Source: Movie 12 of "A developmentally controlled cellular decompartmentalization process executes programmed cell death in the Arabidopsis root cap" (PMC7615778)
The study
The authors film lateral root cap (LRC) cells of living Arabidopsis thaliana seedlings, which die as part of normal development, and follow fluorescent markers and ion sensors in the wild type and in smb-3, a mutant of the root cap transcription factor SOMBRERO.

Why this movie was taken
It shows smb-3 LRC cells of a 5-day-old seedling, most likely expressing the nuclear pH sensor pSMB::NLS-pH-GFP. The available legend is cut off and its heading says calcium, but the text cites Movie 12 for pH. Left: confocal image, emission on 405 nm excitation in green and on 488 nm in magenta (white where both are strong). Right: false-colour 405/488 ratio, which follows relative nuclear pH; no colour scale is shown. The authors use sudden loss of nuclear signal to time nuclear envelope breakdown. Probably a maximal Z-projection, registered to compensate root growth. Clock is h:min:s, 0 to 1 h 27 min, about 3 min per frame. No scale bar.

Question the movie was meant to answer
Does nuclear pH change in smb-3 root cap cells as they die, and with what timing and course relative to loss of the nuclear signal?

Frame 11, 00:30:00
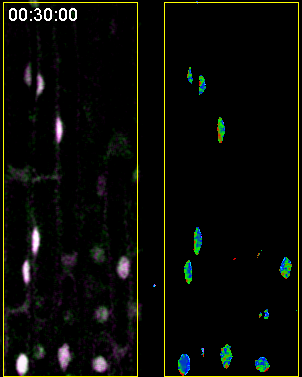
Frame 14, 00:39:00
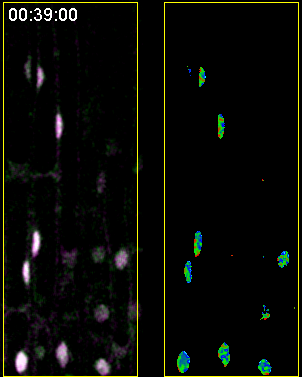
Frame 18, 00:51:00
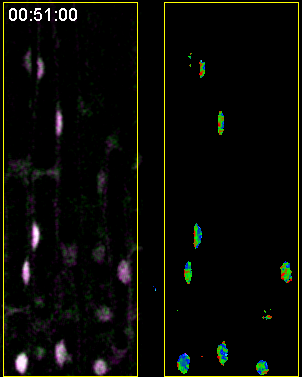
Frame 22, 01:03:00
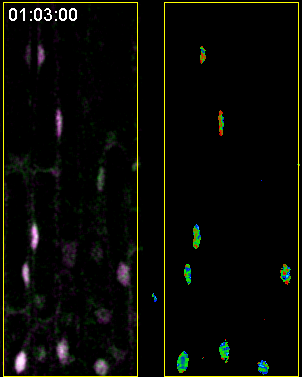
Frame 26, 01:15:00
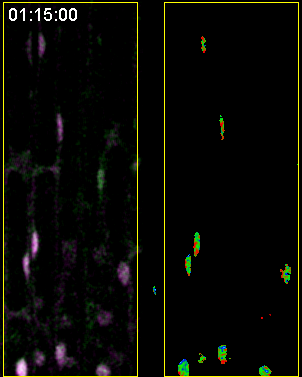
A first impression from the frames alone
One smb-3 cell shifts in the acid direction for about an hour before its nuclear signal is lost. Frames: the 405/488 ratio of this nucleus leaves the common range at about 24 min and falls stepwise. It is almost wholly 488-rich at 66 min and stays low until the signal collapses between 81 and 84 min. The sensor remains in a compact spindle throughout. Knowledge: for pHluorin-type sensors a lower 405/488 ratio means acid. Inference: without SOMBRERO the cell leaks acid or loses proton pumping gradually, while its envelope still holds. Acidification and envelope failure are then separable steps, and acidification alone does not quickly break the envelope.

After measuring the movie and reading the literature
Slow acid drift before smb-3 cell death
In one mutant root cap cell the nucleus appears to turn acid gradually over roughly 50 minutes before its signal is lost, as the authors already say of this movie, although a fifth to two thirds as large a change occurs in nine neighbouring nuclei.

Root cap cells of Arabidopsis die on schedule, and in the wild type the nucleus turns acid only minutes before its contents escape. The first reader saw one cell lacking SOMBRERO do this over about an hour. Two tests come first because they cannot be run: the sensor is not calibrated, and no second smb-3 pH movie exists. This is one death in one root.

The evidence against is substantial. All nine other tracked nuclei also drift down, by 0.06-0.19 against 0.30. Up to 60% of the focal nucleus is saturated at 488 early, which inflates the early ratio and blurs the onset. Rim pixels do not repair this, because the same measure is falsely low in saturated wild-type survivors. A straight line fits about as well as a step, so 'stepwise' is unproven.

The observation still stands. The ratio falls from 0.91 to 0.61, lowest at 66 min, and the signal collapses between 81 and 84 min. It is below six of six main controls in frame 9 and frames 11-28, although dim nuclei T1, T2 and RBu match or undercut it in single frames. At matched unsaturated brightness it is 0.60, against 0.71-0.88 in six others, and local background subtraction changes nothing. I put real acidification at about 75%.

In wild-type Movie 10, one of three deaths can be timed cleanly: its ratio falls within 3-9 min of signal loss. A second is too saturated and a third had already begun.

The interpretation is partly supported. Slow acidification before signal loss is seen as a ratio change. An envelope that 'still holds' is untested: summed 488 signal falls to 0.37 of its frame-16 value, against 0.54-0.77 in five controls, so slow leakage or degradation is possible. Acid leak and lost proton pumping are untested.

None of this is new. The full Movie 12 legend reads 'a slow and gradual acidification occur before NE breakdown'; the text cites the movie for it, and figure 5B,D plots a like course, including a late rise. The paper also reports that CCCP acidifies smb-3 cells without raising their death, which already covers the separability argument.

What is left is small: a lead of about 50 min in this cell, while figure 5E puts the earliest of 11 onsets at about 30 min and most at 3-6 min. Scoring method, saturation or shared drift could explain that. The S5B traces could not be displayed.

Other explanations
(a) Wholly pH-independent drift (unequal bleaching, saturation release, offset). For: 9 of 9 other nuclei drift; heavy early saturation. The rim test does not remove this: in the wild type it gives falsely low early values (0.61-0.69) in saturated survivors, so I no longer rely on it. Against: the focal deficit in unsaturated late frames at matched brightness. As the whole cause about 0.15; as contributor very likely. 
(b) Focus or thinning: area falls from 145 to about 84 px and aspect rises from 2.9 to about 4.5. My earlier argument that green-tinted background would raise the ratio is withdrawn: the ring is untinted (1.3 and 1.2), and subtraction changes nothing. About 0.07 as whole cause. 
(c) Slow sensor leak or degradation alongside acidification: summed 488 at frame 28 is 0.37 of frame 16, against B1 0.77, B2 0.71, R 0.68, BM 0.63, BL 0.54, T2 0.63; RB 0.24 is leaving the field and BL is near its edge. A strip above the nucleus shows no rise, a weak test. About 0.3, compatible with the best explanation. 
Untested: acid leak or lost proton pumping; the source paper calls the ion source unknown.

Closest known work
Nearest: PMC7615778 (opened): same movie, same claim, and a representative trace of like shape. What is left: a lead of about 50 min in one cell, longer than any of the 11 cells in figure 5E, and the shared drift; neither is secure. PMC11530775 (opened at passages): review; root cap pH drop before vacuolar collapse, uncalibrated; no smb-3 slow course in those passages. PMC10980337 (opened at passages): commentary; decompartmentalization impaired or delayed in smb-3, no pH course. Fendrych et al. 2014 is cited there; not opened.

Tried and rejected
Shared drift as sole cause (insufficient in late frames). Rim-pixel correction for saturation: rejected as biased by the wild-type check. Stepwise course: not distinguishable from a line. T2 as a second slow case: 0.90 to 0.70, -0.20/h, never collapses. T1 is also low at the end (0.57 and 0.36) but too dim to use. Compact spindle as proof of an intact envelope: not accepted. Late ratio rise as pH recovery: not accepted here, faint signal. Green-tinted background: not found.

